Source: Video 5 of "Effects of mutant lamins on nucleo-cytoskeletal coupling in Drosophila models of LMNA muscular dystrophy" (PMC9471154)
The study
The authors use third-instar Drosophila larval body wall muscles, opened as a fillet in physiological buffer, to test how mutant lamins and depletion of LINC complex proteins affect the mechanics of muscle nuclei.

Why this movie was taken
It is the control for the LINC complex knockdowns. The muscles express an RNAi against luciferase, driven in body wall muscle. Nuclei are stained with the DNA dye Hoechst 33342 (white on dark); the cytoskeleton is not labelled. A fine glass needle is inserted into the muscle fibre about 10-15 µm from the edge of one nucleus and pulled 30 µm away from it at 2 µm/s, along the long axis of the fibre. Single panel, 20x objective with 1.6x Optivar; 13 frames. The paper states one image every 5 s, but its figure times suggest a shorter interval, so the timing is unsure. No clock or scale bar.

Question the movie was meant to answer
In control muscle, what happens to the position and shape of nuclei when the nearby cytoplasm is pulled?

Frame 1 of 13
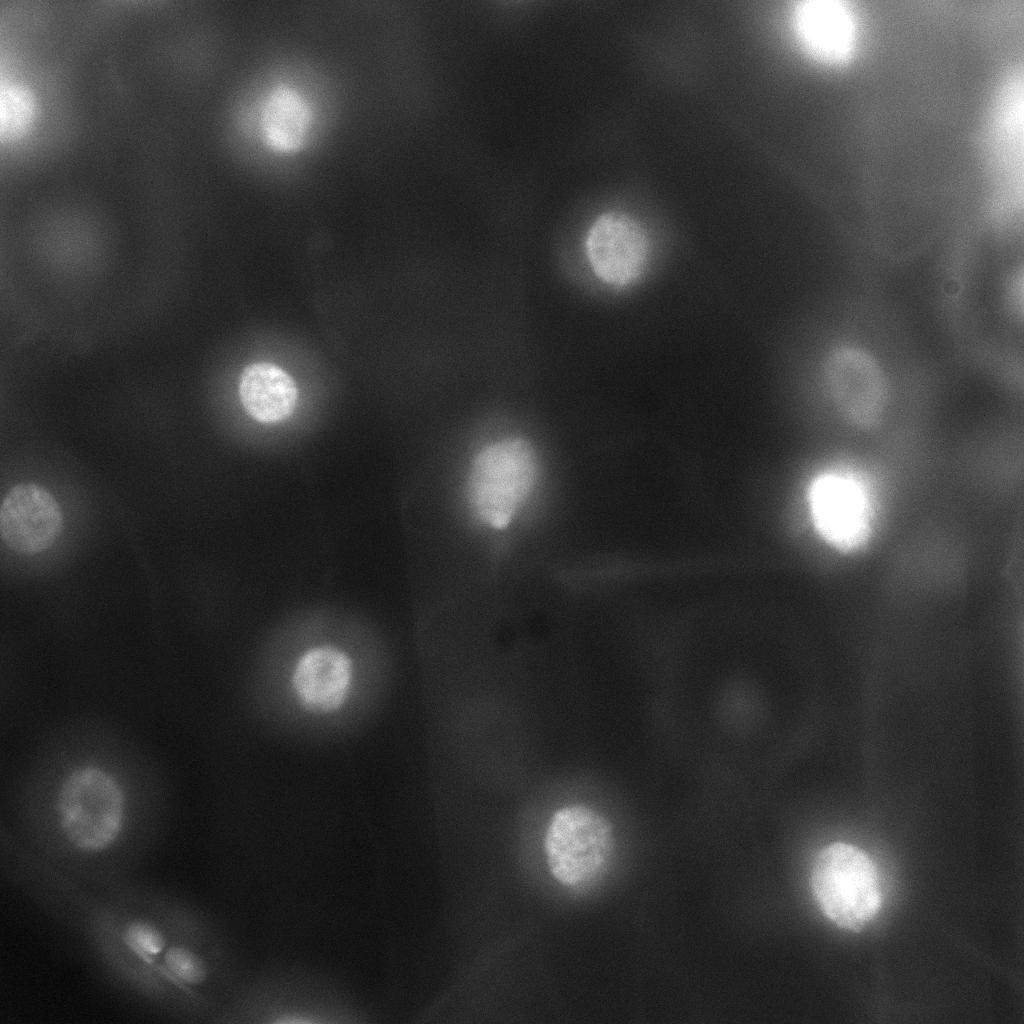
Each larval body wall muscle fibre is a single multinucleate cell, its nuclei spaced along it near the surface, next to the contractile myofibrils. From other work, LINC complexes, with SUN proteins in the inner nuclear membrane and KASH proteins (nesprins) in the outer, connect the lamina to microtubules and actin, helping to anchor and space the nuclei. Force on the cytoplasm can thus reach a nucleus, while lamins and chromatin resist its deformation. The luciferase RNAi should leave these links intact, so this fibre sets the normal response to a local cytoplasmic pull.

Hoechst shows mostly round to oval nuclei with textured chromatin, lying in several fibres and at different depths; faint boundaries suggest that the fibres run roughly lengthwise through the field. The likely target, the central nucleus, sits beside a faint streak that is probably the needle, its tip a short distance from the nuclear edge. This nucleus is already less regular than its neighbours, tapering to a small, bright point with a faint tail on the side facing the needle region. Insertion may have preloaded it through the cytoskeleton, though a pre-existing irregularity or blurred focus could look similar. One frame cannot show whether the pull has begun, so this shape is the baseline.

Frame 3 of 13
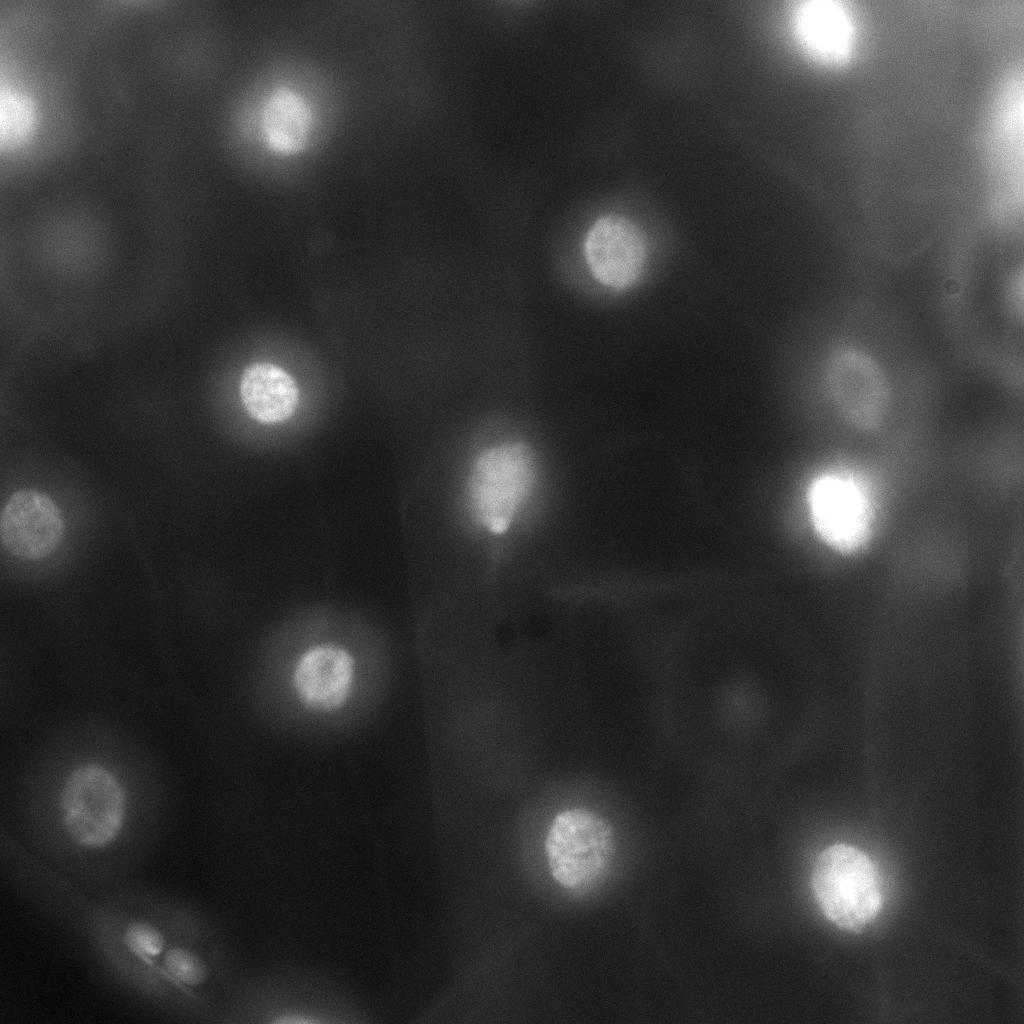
The pull has probably just begun, and the cytoplasm is passing a small part of its displacement to the target nucleus. The streak beside the nucleus stays put at first, then shifts away along the fibre, which supports its being the needle. The taper therefore predates visible needle motion, favouring insertion preload or an existing irregularity.

The nucleus follows by only about a quarter of the needle's shift, so the cytoplasm between them is probably stretching or shearing. Its pointed end and opposite edge advance by similar amounts: so far it is mainly carried along, with little measurable elongation. The faint tail is no clearer than before, so it gives no sign that cytoskeletal links to the envelope are tightening.

Nuclei ahead and behind also drift slightly in the pull direction, consistent with force spreading through a connected cytoplasm. A nucleus far to the side moves about twice as far as they do, but it was already sliding at the same pace before the needle moved, and nuclei in the fibre between barely follow or go the other way. Its motion is therefore probably local to its own fibre, rather than drift of the whole tissue or a response to the pull.

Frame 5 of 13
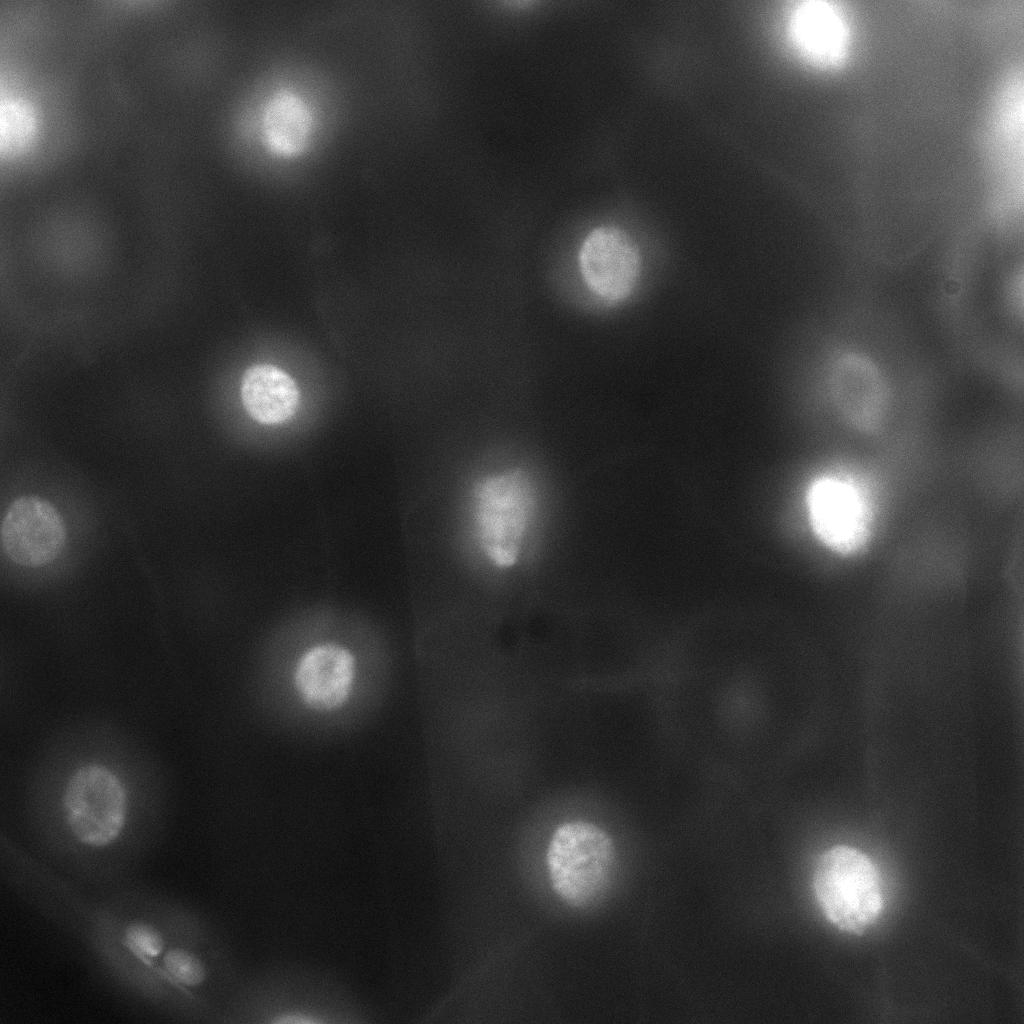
The control fibre is now passing the pull clearly to the target nucleus, mostly as movement. The needle streak keeps retreating along the fibre and the nucleus follows by about a third of that distance. The gap between them roughly doubles, so the intervening cytoplasm must be stretching, shearing or slipping past the needle.

The pointed end advances only slightly farther than the opposite end. The nucleus may be a little longer and narrower, but this is near measurement limits. Its bright point has become a blunter cap and the faint tail has dimmed, either because the lamina and chromatin are being redistributed under load or because focus has changed.

Nuclei ahead of and behind the target, probably in the same fibre, move the same way by less than half as much, while nuclei in the adjacent fibre barely move. This favours force spreading through one connected cytoplasm over drift of the whole tissue. The far-side nucleus keeps sliding at its earlier steady pace, unaffected by the faster pull, as expected if its motion is independent. Intact LINC complexes probably help carry force to the target nucleus, but drag from surrounding myofibrils could contribute.

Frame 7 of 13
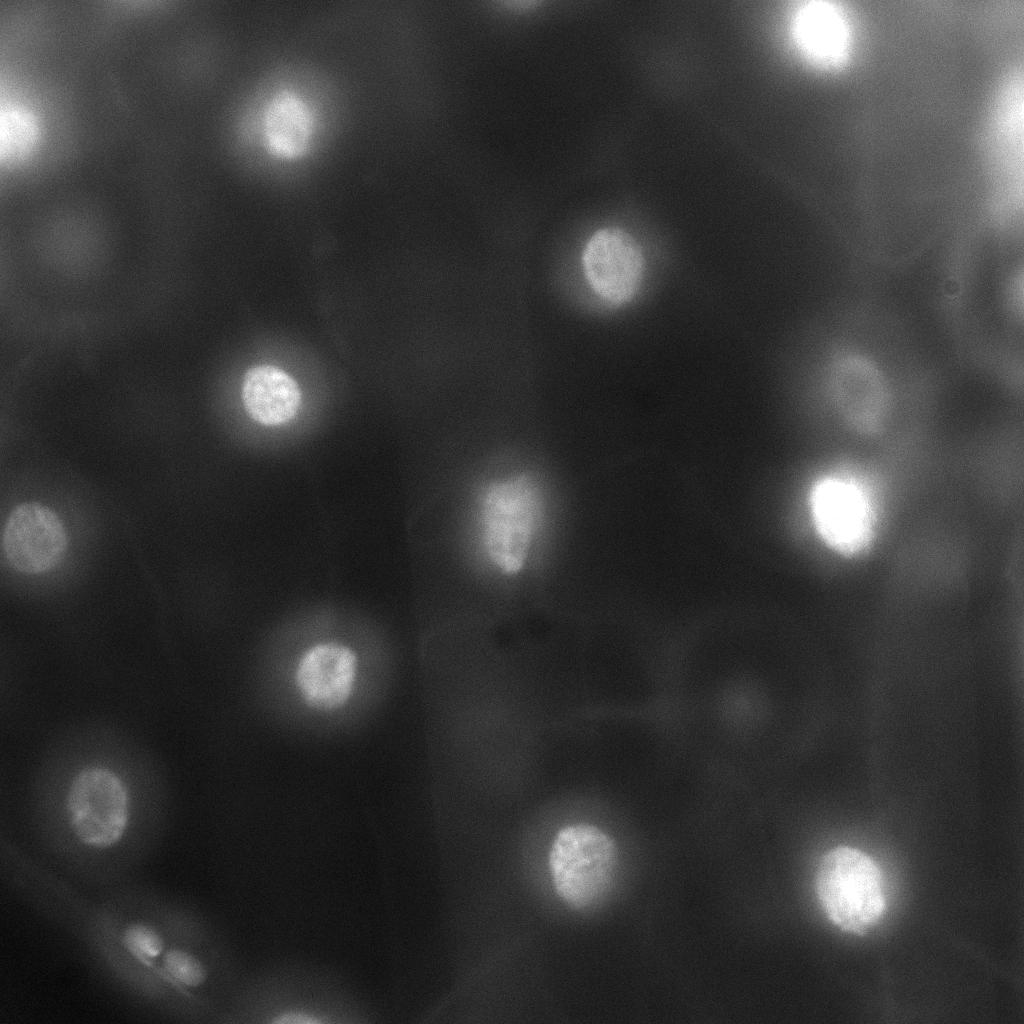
The pull appears to have ended: the needle streak makes one last retreat, then holds position. The target nucleus advances slightly during that step and then almost stops, its leading tip keeping its position instead of springing back. The strained cytoplasm and its links to the nucleus are therefore probably still bearing load, although plastic rearrangement of the cytoplasm would also prevent immediate recoil.

In this last step the nucleus followed by only about a fifth of the needle's travel, so most of it was probably taken up by stretch, shear or slip in the cytoplasm. The pointed end advances a little farther than the trailing end, leaving a tapered nucleus perhaps 5% longer than at the start, close to measurement limits. The lamina and chromatin thus allow limited deformation while the nucleus is mainly displaced. The nucleus also shifts sideways by about 7% of its length, more than its neighbours, so the lateral load on it has probably changed as well.

The nucleus ahead moves a little under half as far. One in a distant fibre shifts slightly more than the target, but at the pace it has kept throughout, whether the needle moves or not, while nuclei in the fibre between hardly move. Its motion thus remains a separate event rather than tissue drift that could explain the target's displacement.

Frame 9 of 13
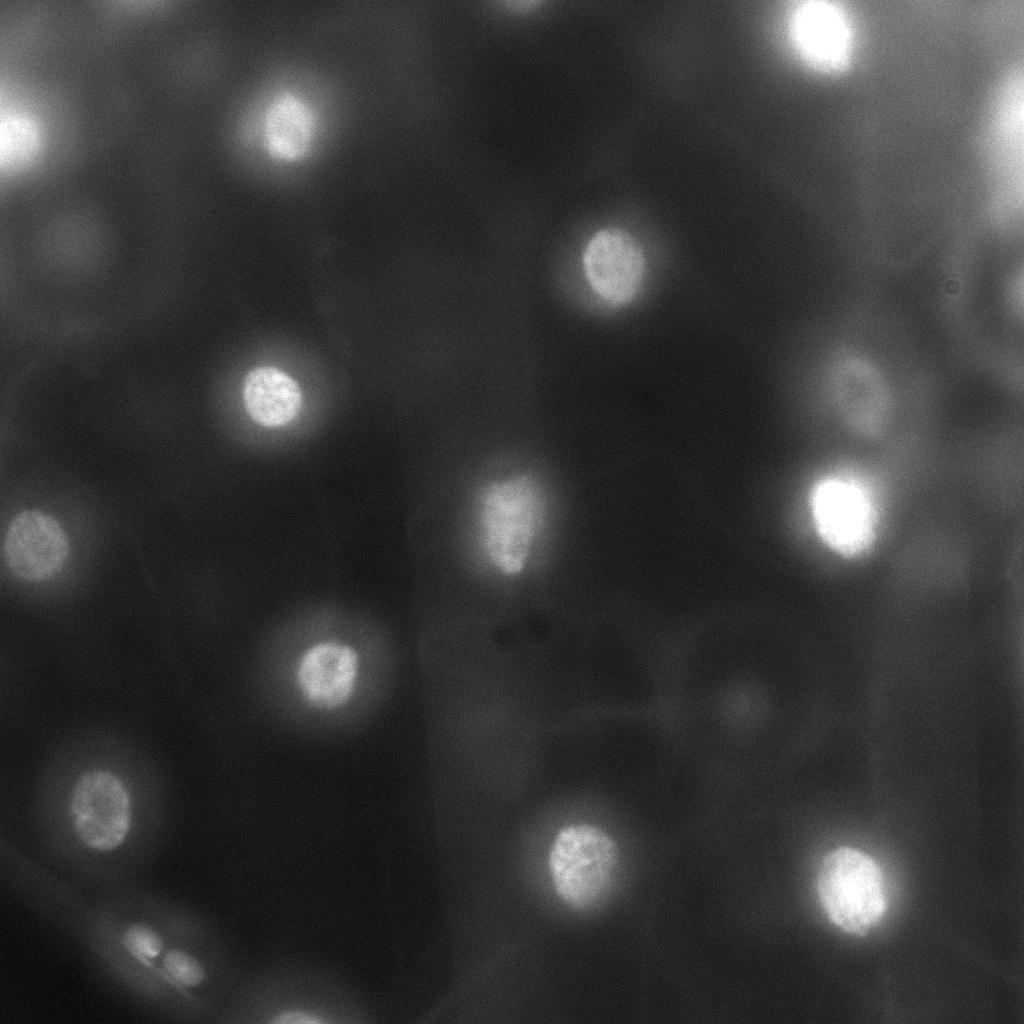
The control fibre is holding its strained state: the needle streak stays in place, and the target nucleus neither recoils nor follows farther. Its two ends shift by about the same tiny amount, no more than nuclei in neighbouring fibres, so the nucleus keeps its length and tapered outline. A still-loaded cytoskeleton, balanced by fibre anchorage and the resistance of lamina and chromatin, would hold it this way; so would cytoplasm that has already yielded. Only releasing the needle could separate these. No slow creep or rounding up is measurable over this short hold, which gives no sign that its connection to the cytoplasm is failing.

The largest movement is in a distant fibre, where a nucleus slides by roughly a tenth of its diameter while keeping its shape. Its pace is the same with the needle still as it was during the pull, so that fibre is probably settling or weakly contracting on its own, and it is a poor reference for the target. In the fibre beside the target, nuclei on either side of its level also creep toward each other by about 1-2% of a diameter, so weak shortening may not be confined to the distant fibre.

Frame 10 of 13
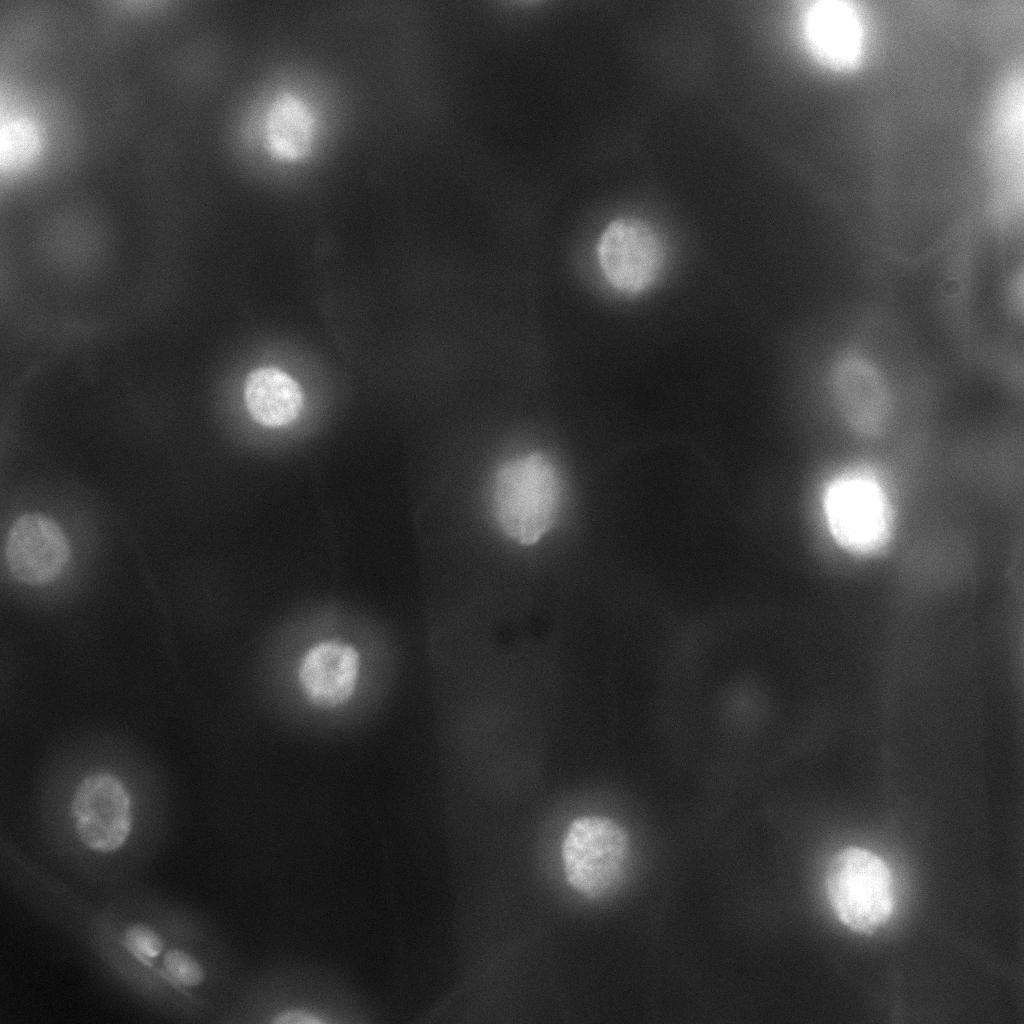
The control fibre has been unloaded and springs back. The needle streak is gone, so the needle was probably withdrawn, though it may have slipped free. Within one frame interval the target nucleus jumps back by more than a quarter of its length, against the pull. Nuclei ahead and behind recoil less than half as far, and those in adjacent fibres hardly move lengthwise. The held strain was therefore substantially elastic, correcting my suggestion that the cytoplasm might already have yielded; any permanent part is still unresolved.

The leading end retreats farther than the trailing end, so the nucleus shortens by about 5%, widens by about a tenth and its taper softens, as expected if lamina and chromatin stored elastic strain. It is now a little wider and rounder than in the first frame, which suggests that needle insertion had already loaded it before the pull. A small point persists at the former leading end, perhaps residual deformation. The chromatin ridges seen under load fade, which could reflect relaxed wrinkles or altered focus.

The target also shifts sideways by about a fifth of its length, together with several neighbouring nuclei on its side of the fibre border, while the fibre beyond that border stays put. The needle had probably been pushing the tissue laterally, again from the first frame on, because the nucleus ends well to the side of where it started.

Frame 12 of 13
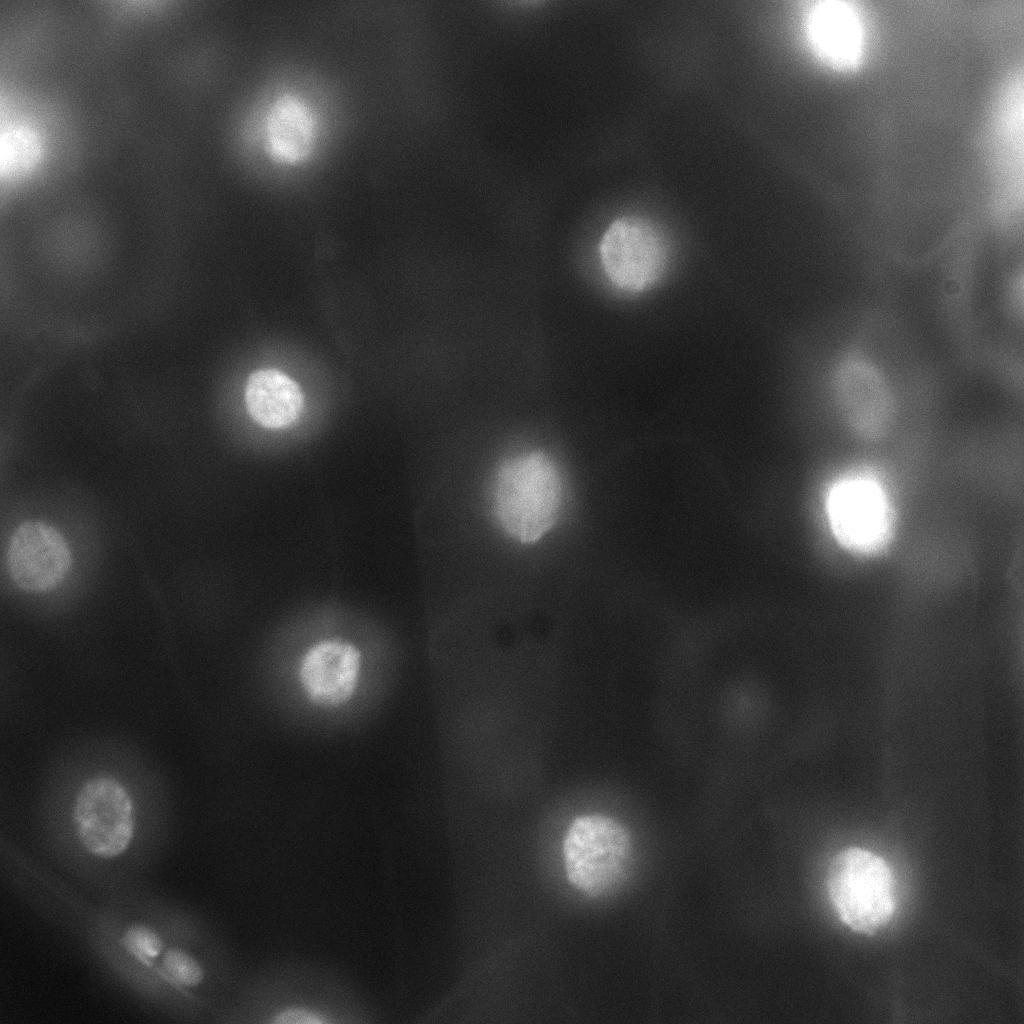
Most of the recoil came in that single jump, followed by only a small slow tail. The target nucleus creeps back by about 1% of its length, and the nuclei ahead and behind by slightly more. For the nucleus ahead this adds nearly a fifth to its first recoil, and the fibre also relaxes sideways a little farther. The return is therefore predominantly elastic, with a minor, probably viscous part that is more visible in the neighbours than in the target.

The nucleus keeps its length and width, so its lamina and chromatin have stopped changing shape measurably. The small point at its former leading end persists, now with a faint line running into it that may be a crease in the envelope. This could be residual deformation, but the taper predates visible pulling, so it need not be damage from the stretch.

Nuclei in the far-side fibre continue to slide in the former pull direction, by up to about a tenth of a diameter, without changing shape. With the needle gone and the pace unchanged, this supports independent settling or weak contraction there.

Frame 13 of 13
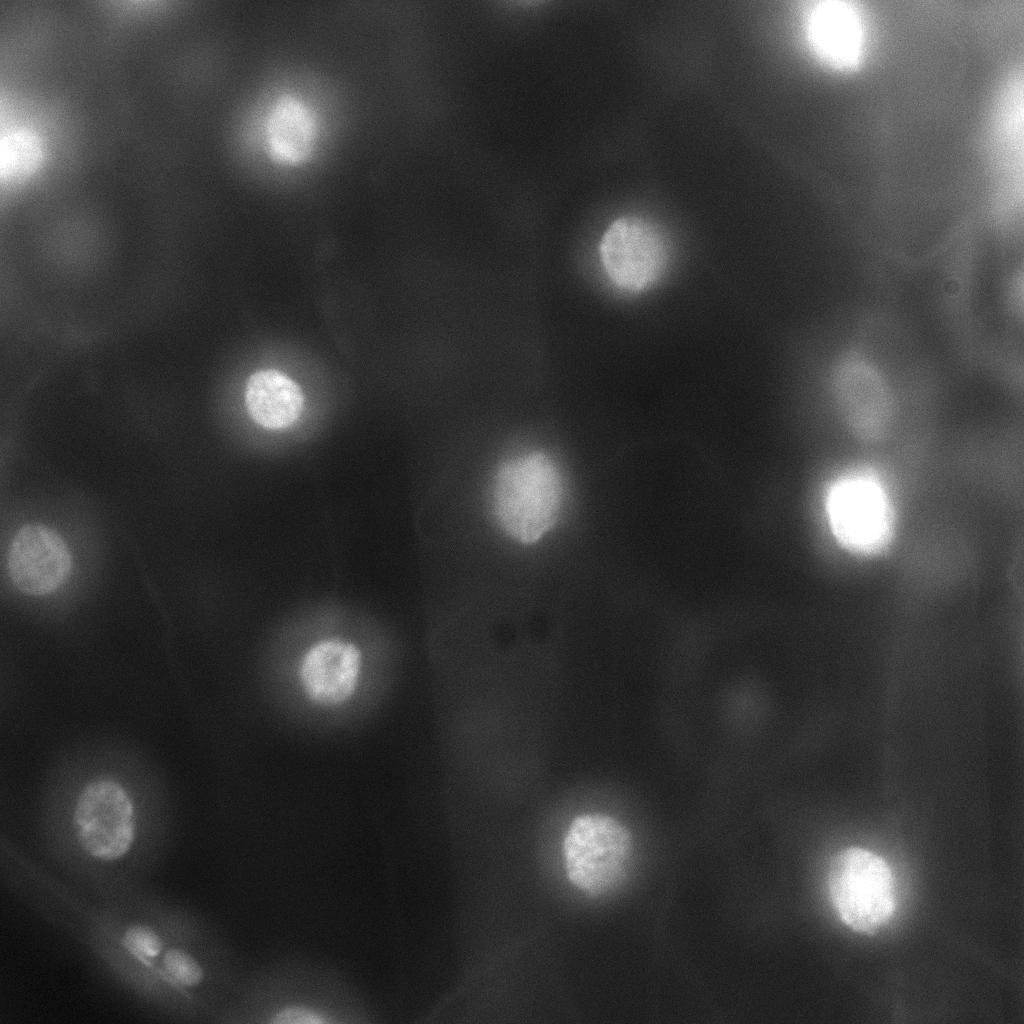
The control fibre has nearly settled after unloading: the target nucleus and the one behind it show no measurable movement or shape change, while the nucleus ahead still creeps back by about 1% of its length. Slow viscous return is thus very small, but may not be finished everywhere along the fibre. The target keeps its small point, but the faint line running into it is less distinct, so my crease reading is weak and focus may explain it.

Nuclei in the far-side fibre still slide in the former pull direction by about 4-5% of a diameter, at roughly the same pace as before and without deforming. That fibre is probably settling or contracting weakly by itself.

Overall, pulling nearby cytoplasm mainly displaced the nucleus and stretched it modestly. The stretch was fully reversed, leaving the nucleus slightly rounder than at the start, whereas only about two thirds of its lengthwise displacement returned. This fits a nucleus mechanically coupled to the cytoplasm, with lamina and chromatin limiting deformation, but only comparison with the LINC knockdowns can separate LINC-mediated force from drag by the surrounding myofibrils.

